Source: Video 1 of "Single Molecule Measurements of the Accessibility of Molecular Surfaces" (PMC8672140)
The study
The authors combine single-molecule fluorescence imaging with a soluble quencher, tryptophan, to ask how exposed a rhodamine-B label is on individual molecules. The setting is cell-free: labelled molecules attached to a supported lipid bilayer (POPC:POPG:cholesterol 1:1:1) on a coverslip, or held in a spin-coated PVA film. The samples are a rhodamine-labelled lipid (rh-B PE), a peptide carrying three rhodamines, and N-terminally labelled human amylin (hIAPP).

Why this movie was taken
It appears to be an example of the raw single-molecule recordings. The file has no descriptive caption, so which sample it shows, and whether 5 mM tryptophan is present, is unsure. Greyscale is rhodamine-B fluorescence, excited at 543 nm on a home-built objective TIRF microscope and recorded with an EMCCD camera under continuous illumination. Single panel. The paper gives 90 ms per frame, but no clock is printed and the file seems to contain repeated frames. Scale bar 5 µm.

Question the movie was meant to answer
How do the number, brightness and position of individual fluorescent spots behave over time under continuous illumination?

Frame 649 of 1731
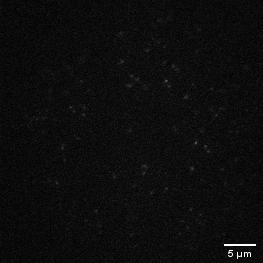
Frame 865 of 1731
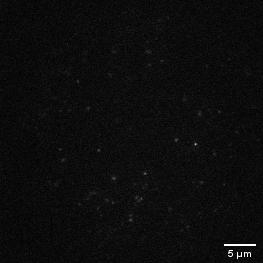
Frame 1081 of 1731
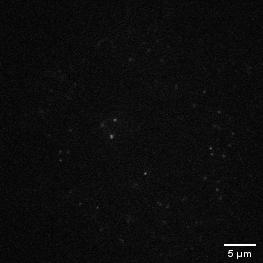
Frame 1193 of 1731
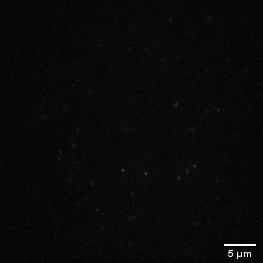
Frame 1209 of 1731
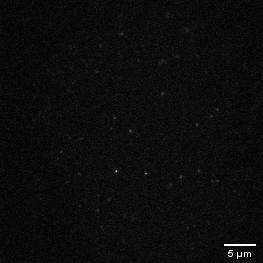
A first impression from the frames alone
The two-level emitter may be a trap holding a dim resident plus a second label that joins, steps out and returns. Seen: the site is dim from the start and brightens about 2.5-fold at 475-478. By 494, four or five labels of similar brightness lie lower left to lower centre, where frame 445 shows almost none. In the 640-649 dip the site returns to near its old low level while a broad smeared emitter hovers about 1 µm above it, and by 692 the site is bright again with no smear beside it. Near the 1144 dip another label lies about 1.5 µm away (frame 1136). Inference: rather than one dye switching state, a label may have been captured near 475, slipped out locally and been recaptured. Against this, mobile labels also lie nearby without a dip (for example 1037), and the 1669-1672 dip has no obvious partner, so more than one mechanism may act. Fluctuating quenching or reorientation of one dye remains possible.

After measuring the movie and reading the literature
Flickering spot: no sign of swapped labels
One fixed glowing spot in an artificial membrane jumps between dim and bright, but the light it loses was not found beside it in the dimmings that could be tested, so a dye changing its own brightness, known for rhodamines, fits better than a trap exchanging labels, although the cause itself was not measured.

First, what is missing: no test here identifies the cause of the switching. Polarisation, spectrum, lifetime and photon statistics do not exist for this movie, and only every third frame could be read. What can be tested is whether the light lost in a dip turns up nearby.

The events are real. After tracking the spot and correcting the display dimming, its light is about 211 before frame 475, about 480-500 from 478, about 600 from 1444, and gone at 1705. Nine dip episodes were found; eight fall to 201-294 from either bright level.

Three of the nine dips have a label within 1.6 µm, two of them probably the same visitor. In the longest, 640-649, that visitor was already beside the bright site from 619 to 637, keeps its brightness (mean 523 against about 490) and is still separate as the site recovers. The lost light, about 220, does not reappear. At 664 the visitor is likewise unchanged but had just crossed the site, and 1144-1147 is ambiguous. In five dips with no neighbour, light within 2 µm falls by a mean of 475, which light conservation would give about once in 10,000 draws; none of those frames is decisive alone. Added test labels of 250 units were found in at least 252 of 260 trials when compact, but in only 123 and 39 of 260 when strongly blurred. So a compact label stepping just outside the site would have been seen; a blurred one, or one that jumped farther than 2 µm, might not.

Several results lean the other way. Visitors are commoner in dip frames (50% against 8%), though this rests on two visits, its p value depends on the radius, and 8 of 11 approaches cause no dip. Position offsets average to zero over 14 dip frames, but single episodes are displaced by up to 0.4 pixel in opposite directions. The last flash, at 1723, has the low level.

A single emitter with dim, bright and dark states is the simplest account; I put it at 75%, several dyes on one molecule at 13%, and the trap at 10%. One other held spot also rises from about 236 to 410 and later blinks, so the claim covers these two spots only.

The paper neither shows nor discusses this (Figures 1, 4, 5, 6, 7 and DataSheet1). Several emissive levels and dim states are already described for single rhodamines including rhodamine B (PMC10821931). What remains new is only the membrane setting. The labels gathering at lower left mostly arrive before the step.

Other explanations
1. Trap with a dim resident plus a second label that steps out and returns (about 10%). For: visitor enrichment in dip frames, episode-specific position offsets, mobile labels available. Against: 6 of 9 dips have no label within 2 µm, 8 of 11 approaches within 10 px have no dip, the visitor precedes the dip in the longest episode, the 2-µm light falls in neighbourless dips, and loss at 1705 shows no pause. Not excluded: fast escape beyond 2 µm, or a strongly blurred label.
2. Several dyes on one held molecule, e.g. tris-rhodamine peptide or an aggregate (about 13%). For: levels of about 200, 480 and 600 are roughly 1:2.4:3. Against: direct drops from 600 to 200 (1501, 1669) and from 600 to 0; the sample is probably rh-PE because mobile labels are plentiful (inference). Untested.
3. A passing label dims the site. Against: it sits about 1 µm away, beyond contact or energy transfer (established knowledge), and 8 of 11 approaches do nothing. In 664 the label had just overlapped the site, so contact there is not excluded.
4. Focus, laser or display artefact. Against: gain is flat through 475-478 and 640-649. It does explain part of the raw late dips.
5. Tryptophan complex. Untestable: presence of quencher in this file is unknown.

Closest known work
PMC10821931 (opened, passages), nearest: single rhodamines including rhodamine B show non-binary blinking with several emissive levels (5 and 7 in the example 5ROX and R6G traces), dim states attributed to rotation of dialkylamino groups, N-dealkylation and environment, and xanthene on/off events of tens of ms to hundreds of s. Same: dim, bright and dark states in the same dye family. Differs: dyes immobilised on glass, not a labelled molecule in a bilayer. Left as new: only the setting, from one site and one similar spot.
PMC3587577 (opened, passages): TMR and ATTO probes on DNA switch between a bright and a dim, non-zero state as Cu2+ binds. Differs: metal-ion quencher, no membrane.
PMC11957375 (opened, passages): single lipids in supported bilayers have mobilities over three orders of magnitude. Differs: no brightness states, no site exchange.
PMC12809631 (not opened; search result): blinking used to identify rhodamine B in ink.

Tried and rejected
Fixed-position photometry gave false gradual changes because the site wanders by up to 4 px; replaced by free-centre fits. Raw late dips were contaminated by display dimming; gain-corrected. The first joint fit missed the overlapping visitor at 658-661 and made the summed light look low (656, 615); a fit allowing blur gives 956 and 776, so light is only roughly conserved at the merge and I no longer use it as a strict control; injections replace it. The 667 result of that fit is unreliable because the label lies outside its window. Doubtful weak extra peaks at 640 (79 units) and 1144 (492 units, very diffuse) are close to the detection threshold (5.3 and 5.2 against 5). Brightness of nearby labels is only weak evidence: isolated labels have medians 342-434 with wide spread, so 200 plus one ordinary label would not be clearly different from 600.

